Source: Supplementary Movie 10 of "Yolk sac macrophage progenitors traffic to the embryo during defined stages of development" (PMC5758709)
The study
The authors use intravital microscopy and genetic fate mapping in mouse embryos to ask whether, when and by what route macrophage progenitors made in the yolk sac reach the embryo.

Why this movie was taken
It belongs to a test of whether the onset of fetal definitive (stem-cell-derived) blood formation affects this movement. Mice without the transcription factor MYB lack definitive blood formation. The movie shows the yolk sac of a Cx3cr1 GFP/+ : Myb-/- embryo at embryonic day 12.5; a companion movie shows E10.5. Green is GFP expressed from the Cx3cr1 locus, marking pre-macrophages and macrophages. No separate vessel stain is described for this movie; the authors identify vessel borders by spontaneous contrast in the GFP channel, and yolk sac tissue is autofluorescent. Single panel, live epifluorescence imaging in warmed PBS (37 °C). The printed clock runs from 0 to 59 sec; the frame interval is not stated. Scale bar 100 µm.

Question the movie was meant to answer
In a yolk sac lacking MYB at this stage, how are the GFP-positive cells distributed and shaped, and do any move through the vessels during the recording?

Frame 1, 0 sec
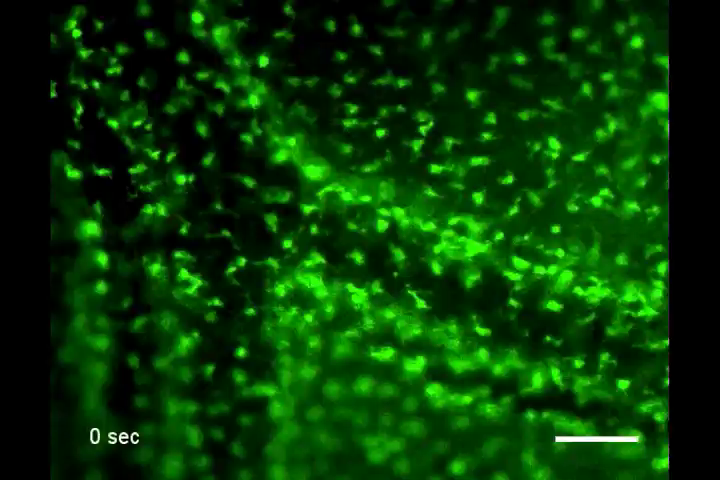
The yolk sac is a thin membrane of endoderm, mesoderm and mesothelium whose mesodermal vessels connect with the embryo's circulation. From other work, its progenitors give rise to macrophages early and without MYB; pre-macrophages that enter the blood can reach the embryo, while others settle locally and extend processes. Stem-cell-derived blood formation needs MYB, so in this mutant Cx3cr1-GFP should mark almost entirely the yolk sac lineage. The test is whether these cells still travel at E12.5, or whether traffic is low even without definitive blood formation. One minute suits that question: a cell carried by blood should cross the field in seconds, whereas a crawling macrophage would barely shift.

At the start, the Myb-deficient yolk sac is densely populated by GFP-positive cells, so this population does not depend on MYB. Many in the sharply focused areas are angular or elongated with short processes, the form of tissue-resident macrophages. Others look compact, but some of that roundness, especially in the blurred lower region, reflects focus. Macrophages crowd along brighter tissue bands that flank broad darker channels, probably a vessel trunk and its branches, though folds could also produce this pattern. Many cells, not just those at the borders, overlie the channels, but one frame cannot show whether they lie in the wall, above or below the vessel, or in the blood.

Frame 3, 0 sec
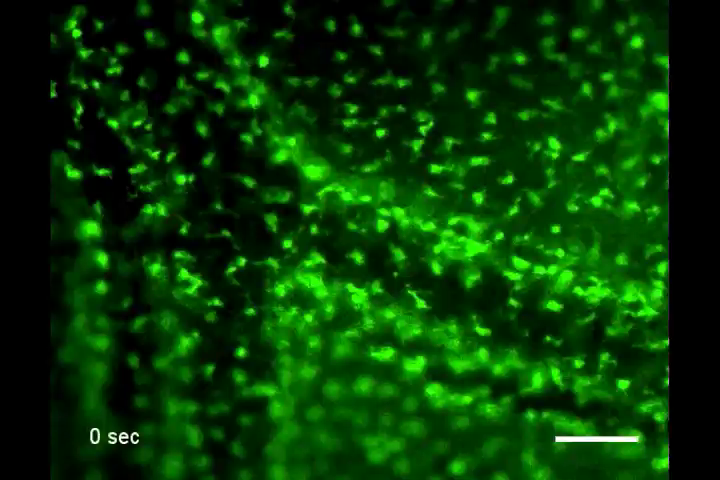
The macrophages look exactly as they did at the start, including the branched cell lying over the dark channel and its compact neighbours, but this is not yet evidence that they are anchored. The two views almost certainly show one and the same camera exposure, repeated in the film while the clock still reads 0 sec, so no biological time separates them.

The cells over the channels therefore remain undecided. They could be macrophages held in the vessel wall, cells in tissue above or below it, or pre-macrophages in the blood, and these possibilities will only separate once a later exposure is seen. At that point flowing blood should carry a free cell tens of micrometres between exposures, while an attached macrophage, which elsewhere crawls at micrometres per minute, should stay where it is. It is too early to say anything about traffic in this Myb-deficient yolk sac.

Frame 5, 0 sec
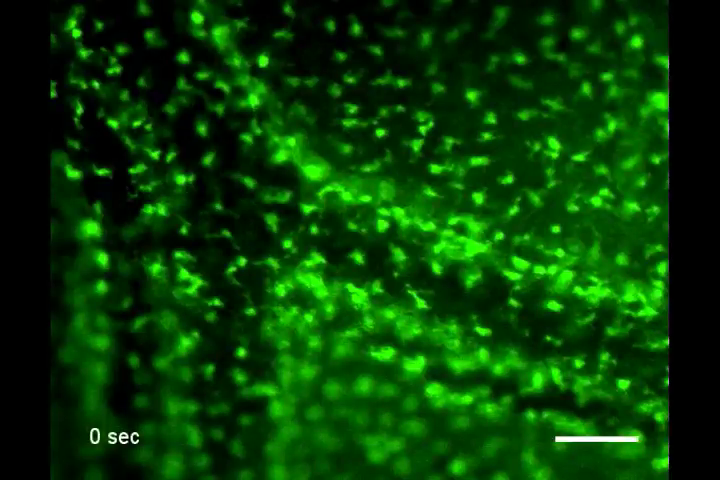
The macrophages of this Myb-deficient yolk sac stay in place across the first new exposure, about 0.4 sec after the start: those along the bands and those over the dark channel keep both their places and their processes, and no GFP-positive cell can be followed along a channel. A free cell in blood flowing at 100 µm per second would have moved about 40 µm, so the cells over the channels are probably attached.

The faint shading inside the channels changes more than the surrounding tissue does, most clearly in the broad trunk. That hints at unlabelled blood moving through, but one step, with a general brightness change, cannot establish it. From other work, Myb-null embryos live to about E15.5 on primitive red cells, which arise without MYB (PMC3904103). Those cells carry no Cx3cr1-GFP, so they would show only as shifting faint shadows. For now the frames support a resident population holding its position and leave open whether any pre-macrophages are still travelling.

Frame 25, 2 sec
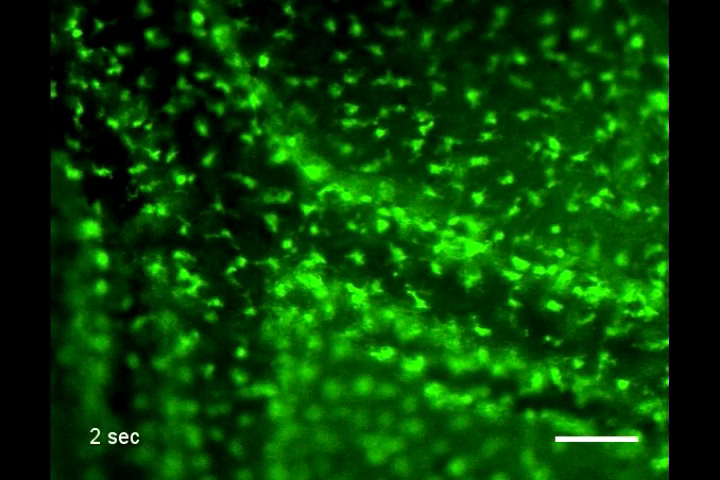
The macrophages of the Myb-deficient yolk sac remain anchored now that the clock has reached 2 sec, while the vessel beneath or around them is probably carrying blood. Fine shading flickers about twice as strongly inside the channels as in the surrounding tissue, over a broad trunk and the two branches it divides into. Unlabelled blood cells streaming past most likely cause this, since equally dark areas away from the channels stay quiet.

The branched cell over the dark channel keeps its position and processes, as do its compact neighbours and the cells crowded along the bands. Even slow flow of about 50 µm per second would have carried a free cell roughly one scale-bar length in two seconds. The cells over the channels are therefore probably held in the wall or surrounding tissue rather than travelling in the lumen. No GFP-positive cell or streak can be followed through a channel, though occasional passing pre-macrophages could be missed in so brief a window.

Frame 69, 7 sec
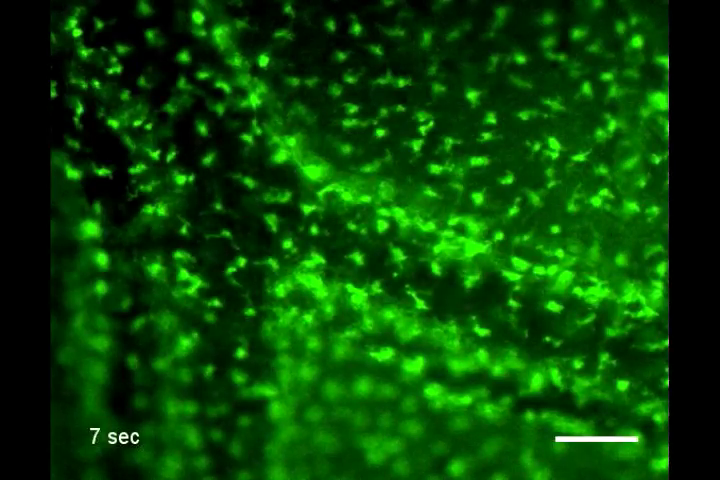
The macrophages of this Myb-deficient yolk sac stay settled through 7 sec. The branched cell over the dark channel, its compact neighbours and the cells crowded along the bands keep their positions and main processes, and no GFP-positive cell can be followed along a channel.

The longer wait mainly strengthens the case against slow traffic. The field is roughly 750 µm wide, so a cell drifting at 50 to 100 µm per second would have stayed in view for most of these five seconds. A cell in fast flow, near 1 mm per second, could cross in under a second and leave only a brief streak, so rare fast passages are less securely excluded.

The vessels themselves are probably perfused. Their interior keeps flickering, about three to four times as strongly as the surrounding tissue, in the trunk and both branches, as passing unlabelled blood cells would produce. The bordering tissue barely moves, so a shaking membrane is an unlikely cause. Missing travellers are therefore better explained by few GFP-positive cells in the blood than by stopped circulation.

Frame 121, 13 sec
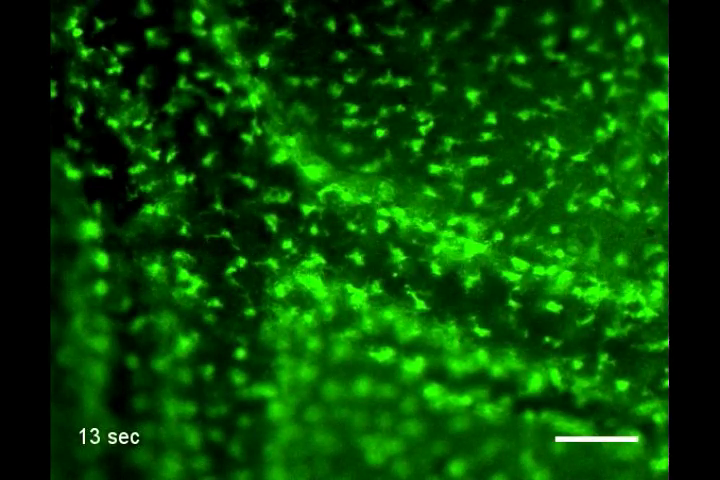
The macrophages of this Myb-deficient yolk sac did not visibly change between 7 and 13 sec. The branched cells over the dark channel keep both their bodies and their thin processes, the crowded cells along the bands stay in place, and no GFP-positive cell can be followed through a channel. Thirteen seconds without a visible traveller makes steady, slow traffic unlikely here, though a rare cell in fast flow could still be missed. The flicker confined to the vessels continues, so blood is probably still moving past these stationary cells.

The lasting arrangement is also informative. Away from the bands, single macrophages sit a few tens of micrometres apart with little overlap, much like resident macrophages in other tissues, where neighbours probably space themselves by contact and by competing for growth factors such as CSF1. That suggests a network already settled in the membrane, but stillness over seconds cannot exclude slow crawling, which would take minutes to show.

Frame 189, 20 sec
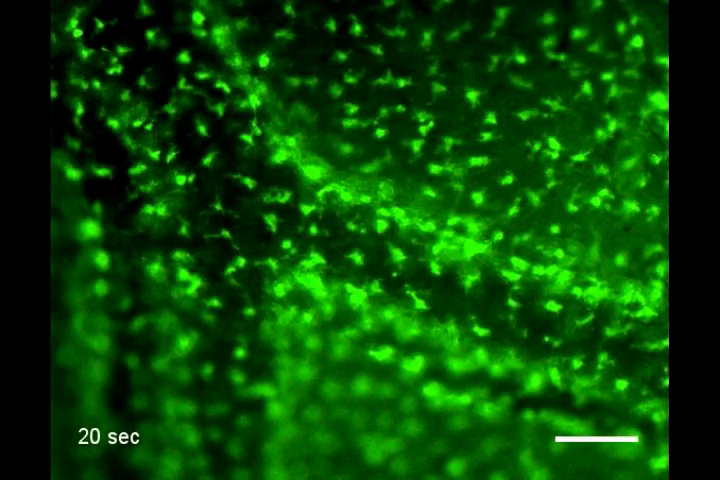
The macrophages of this Myb-deficient yolk sac remain settled from 13 to 20 sec. The branched cell and its compact neighbours over the dark channel, and the cells crowded along its borders, keep their places and main processes, and no GFP-positive cell can be followed along a channel. A slow focus change now resolves more processes on cells over the trunk while cells in the lower region blur, so several that looked compact are branched macrophages.

Unchanged processes do not mean idle cells. Microglia elsewhere move their processes by a few micrometres per minute, well under a micrometre in seven seconds and too little to resolve here.

If the quiet lasts, low traffic at this stage could not be blamed on stem-cell-derived blood cells, since this mutant lacks them. A likelier cause would be that most progenitors have already left or matured into tissue macrophages, as the many branched cells suggest. Stopped circulation is a weaker explanation, because the vessel interiors still flicker as passing blood would make them, though brief fast passages could still be missed.

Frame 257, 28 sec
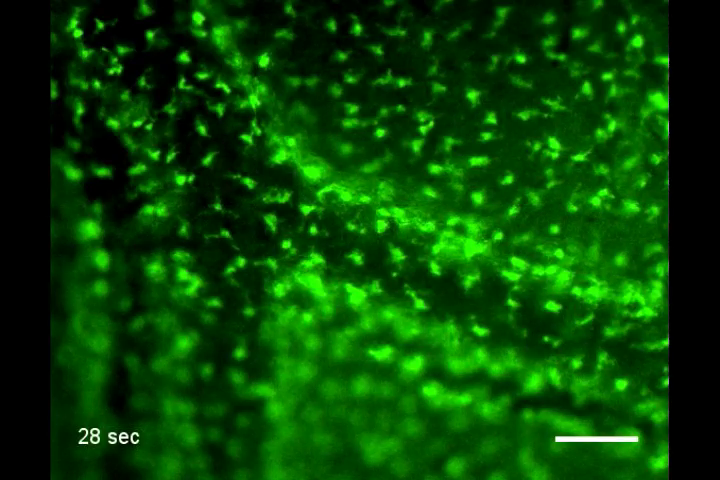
The macrophages of this Myb-deficient yolk sac remain in place from 20 to 28 sec. The cells over the dark channel keep their bodies and main processes, those clustered along its borders do not rearrange, and no GFP-positive cell can be followed along a channel.

Nearly half a minute without a visible traveller now gives a rough limit. If slow-moving pre-macrophages passed at random, seeing none in 28 seconds would make an average above about six per minute in this field unlikely. That is low beside the many settled cells, but it does not mean zero, and it does not cover cells fast enough to slip past unseen.

The comparison with E10.5 in the same genotype matters most. If cells travel there but not here, the decline would probably follow the yolk sac lineage's own timing. The vessel interiors here still flicker about twice as strongly as the tissue around them, so blood is probably available to carry any cell that enters it.

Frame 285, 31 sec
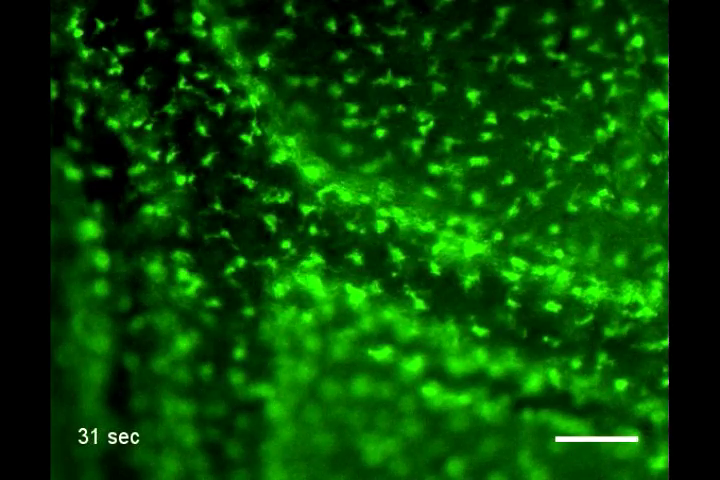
The macrophages of this Myb-deficient yolk sac stay settled from 28 to 31 sec. The branched cells over the dark channel and those crowded along its borders keep their places and main processes, and no GFP-positive cell can be followed along a channel. Three more seconds barely tighten the earlier limit on traffic. The vessel interiors keep flickering, so blood is probably still passing.

One settled cell, or tight cluster, over the vessel near the bright band hints at what this population may be doing. Its GFP surrounds two or three rounded dark gaps, each several micrometres across, that persist over the interval. In other embryonic tissues, macrophages clearing dying cells carry large vacuoles that exclude cytoplasmic GFP, so this may be a macrophage that has engulfed material. Neighbouring macrophages or curled processes around unlabelled cells would look similar, and no uptake is seen. If it is phagocytic, that would fit mature resident macrophages better than travelling pre-macrophages.

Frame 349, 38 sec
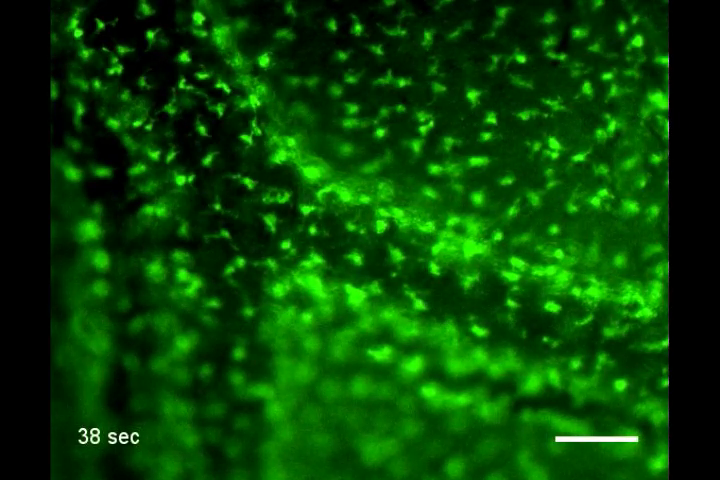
A GFP-positive cell now travels through the vessel of this Myb-deficient yolk sac, the first seen in the recording. It appears in the trunk at about 32 sec, runs close to one wall, passes the fork into the descending branch and leaves the field between 36 and 37 sec. It is round, roughly 15 µm across in this blurred view and shows no processes, as expected of a pre-macrophage in blood, though a detached older macrophage cannot be excluded. It covers more than 500 µm in just over four seconds, about 125 µm per second. Its advance alternates between long and short steps, probably because flow is pulsatile or because it brushes the wall.

The passage shows directly that the trunk and this branch are perfused, with flow from trunk to branch. The settled macrophages over and beside the vessel keep their places meanwhile, so they must be held by wall or tissue. Transport of yolk sac-lineage cells is therefore still possible at E12.5 without stem-cell-derived blood formation, but one cell in 38 seconds makes it rare beside the dense resident population.

The cell or cluster with rounded dark gaps keeps its pattern, compatible with vacuoles or enclosed cells.

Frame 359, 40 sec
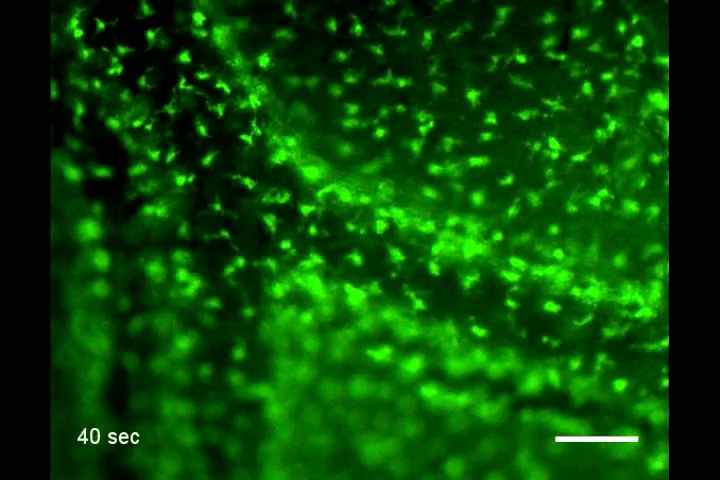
The macrophages of this Myb-deficient yolk sac stay settled from 38 to 40 sec. Those over the dark channel and along its borders keep their bodies and main processes, and no second GFP-positive cell follows the one that has just passed. Its passage was therefore an isolated event, not the first of a stream, although two seconds is a short test. The vessel interiors still flicker, so blood probably keeps flowing without visible GFP-positive cells.

The cell or tight cluster with rounded dark gaps stays in place, and the gaps persist although the rim around them looks a little less complete than at 38 sec. Fine detail in nearby macrophages also softens slightly, so imaging explains this better than a phagosome opening or a process retracting. Macrophage membranes elsewhere can ruffle within seconds, but no real rearrangement is shown here. The gaps remain compatible with engulfed material or with unlabelled cells enclosed by macrophage processes.

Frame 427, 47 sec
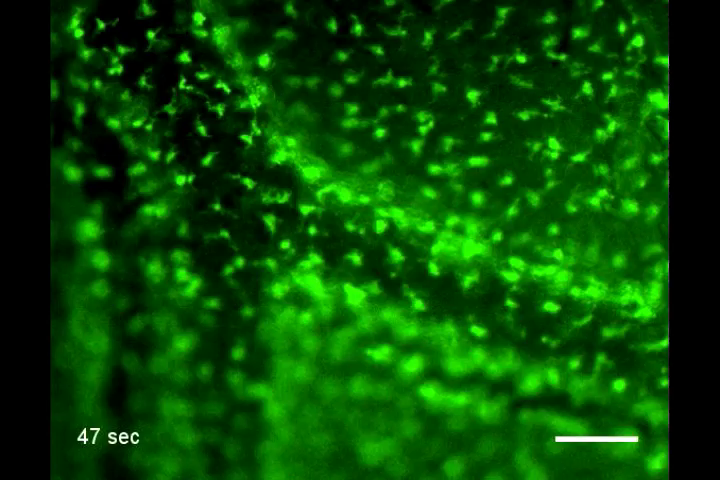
The macrophages of this Myb-deficient yolk sac stay settled from 40 to 47 sec. Those over the dark channel and along its borders keep their bodies, none lets go of its place, and no further GFP-positive cell can be followed along a channel. One traveller in 47 seconds is low traffic: an average above roughly six such cells per minute in this field becomes unlikely. The vessel interiors still flicker, so blood is probably flowing with almost no GFP-positive cells in it.

Fine processes fade on cells over the right-hand branch and in the lower tissue, while cells over the trunk show theirs clearly. Such regional change is a drift in focus, not macrophages retracting. The macrophage or cluster with rounded dark gaps keeps the same gaps; whether they are engulfed material or enclosed cells is still unresolved.

The recording tests transport better than departure: leukocytes elsewhere take minutes to cross a vessel wall, so a pre-macrophage slowly entering the blood could look as still as its resident neighbours.

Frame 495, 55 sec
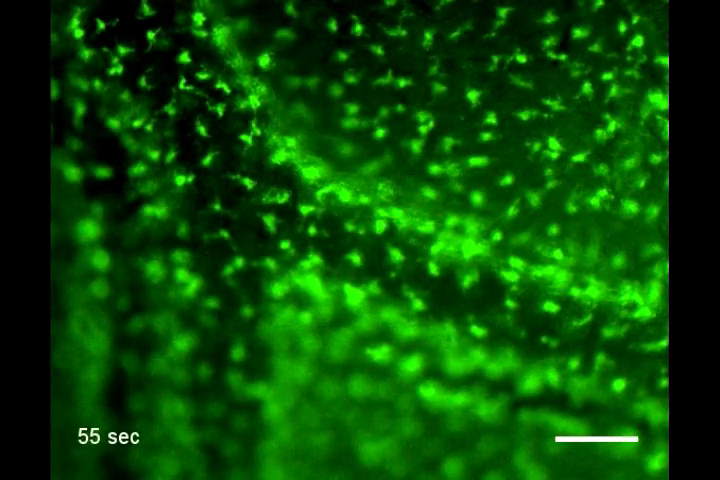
The macrophages of this Myb-deficient yolk sac stay settled from 47 to 55 sec, and this includes the rounded cells most likely to be mistaken for travellers. In the blurred region beside the lower dark channel, compact GFP-positive cells keep the same positions relative to one another, shifting together by only a micrometre or so as the tissue drifts. Their round outline therefore does not mark cells adrift in blood, unlike the round cell that swept down the trunk and branch earlier. They are probably resident macrophages seen out of focus, or less mature cells attached to tissue or vessel wall; shape alone cannot decide.

No further GFP-positive cell can be followed along a channel. With one seen in 55 seconds, an average above roughly five per minute in this field becomes unlikely. This fits rare traffic at E12.5 without stem-cell-derived blood formation, in vessels that the earlier passage and the continuing flicker indicate are perfused. Brief fast passages could have been missed.

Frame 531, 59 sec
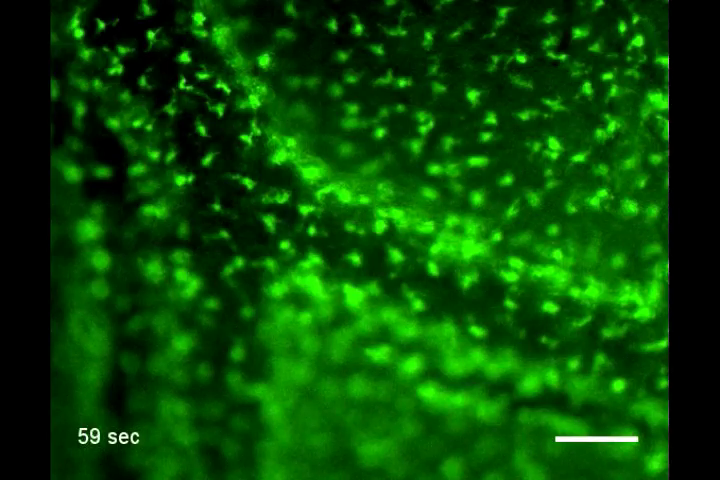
The macrophages of this Myb-deficient yolk sac stay settled to the end of the recording at 59 sec. Branched cells over the dark channel, crowded cells along its borders and the cell or cluster with rounded gaps keep their places, and no further GFP-positive cell can be followed along a channel. Finer processes in the lower half are now blurred by focus drift, not lost.

Over the minute, the GFP-positive population appears dense, widely spread and, where focus is sharp, mostly branched or angular. This fits a lineage that has largely matured into resident macrophages without MYB. One round cell travelled through the vessel, at 32 to 37 sec, so traffic is rare rather than absent: more than about five such cells per minute is unlikely here, though brief fast passages could be missed.

Low traffic therefore does not require stem-cell-derived blood formation. It is also not simply stopped circulation, because that cell was carried from trunk to branch. MYB loss itself also removes later yolk sac progenitors (PMC7930747), which could lower the supply of travellers, so its effect on timing needs comparison with MYB-competent yolk sacs of the same age and with the E10.5 mutant.

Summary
In the yolk sac, early progenitors make macrophages without MYB. Some pre-macrophages leave through the blood, while others settle and extend processes. In this Myb-deficient E12.5 yolk sac, Cx3cr1-GFP-positive cells are dense from 0 sec, scattered singly across the membrane, crowded along bands flanking dark channels, and just as dense over the channels. The channels are a vessel trunk, about 130 µm wide, forking into two branches of about 70 to 85 µm. Their interiors flicker about two to four times as strongly as the surrounding tissue throughout, most likely because unlabelled blood cells stream through.

From about 32 to 37 sec one round GFP-positive cell enters by the trunk, keeps near one wall, passes into the descending branch and leaves. It covers about 540 µm in 4.3 sec, about 125 µm per second. No other clear traveller is seen, and the settled cells keep their arrangement. Neighbours shift together by a few micrometres, which points to tissue or focus drift, not crawling.

Focus drifts steadily: several compact cells over the trunk prove to be branched from about 20 sec, while branched cells in the lower half blur into round shapes. Much of the apparent roundness is therefore optical. The population looks like largely settled resident macrophages formed without MYB, with rare cells still in the blood.

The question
The movie answers this for one yolk sac. GFP-positive cells are numerous, widespread and concentrated along the vessel borders. Where focus is sharp, most are branched or angular; blurred cells cannot be classified. One cell, round and without visible processes, moves through the vessel in 59 sec. Traffic is thus rare but present, and more than about five such cells per minute is unlikely; faint or very fast cells could be missed. The passing cell shows that the trunk and descending branch are perfused; flow in the other branch is inferred from flicker alone. Low traffic is therefore not simply stopped circulation and needs no stem-cell-derived blood formation. In the companion E10.5 movie of the same genotype, round cells visibly move through the vessels. The E12.5 Cx3cr1 movie without MYB loss shows flicker in its vessel but no clear traveller by the same search, though its contrast is lower. This suggests a decline with age, but single movies cannot give rates, and the traveller's identity as a pre-macrophage is inferred from its shape and transport.

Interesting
First, the traveller hugs the wall of a wide vessel and advances in alternating long and short steps, from about 35 to 280 µm per second. Pulsatile flow or brief contacts with the wall could both explain it. I am sure of the passage, and unsure of the cause, because exposures only about every 0.4 sec could alias a heartbeat. Faster imaging with labelled red cells and an endothelial stain would separate these.

Second, macrophages are as dense over the flowing vessel as outside it, and those over it flicker about twice as much as others. Red cells may pass in front of them, placing them on or behind the far wall, or the flickering lumen may simply add to their signal. I have moderate confidence that they are attached, and low confidence in their depth. Confocal volumes with an endothelial stain would show which lie in the wall, outside it or in the lumen, and whether the crowding at the borders is more than folded tissue.

Third, one cell or tight cluster over the vessel surrounds rounded dark gaps, clearest from about 20 to 47 sec. It could be a macrophage that has engulfed dying cells, or processes wrapped around unlabelled neighbours. My confidence in phagocytosis is low. Membrane, lysosome and cleaved caspase-3 labelling at high resolution, with longer imaging, would separate these.

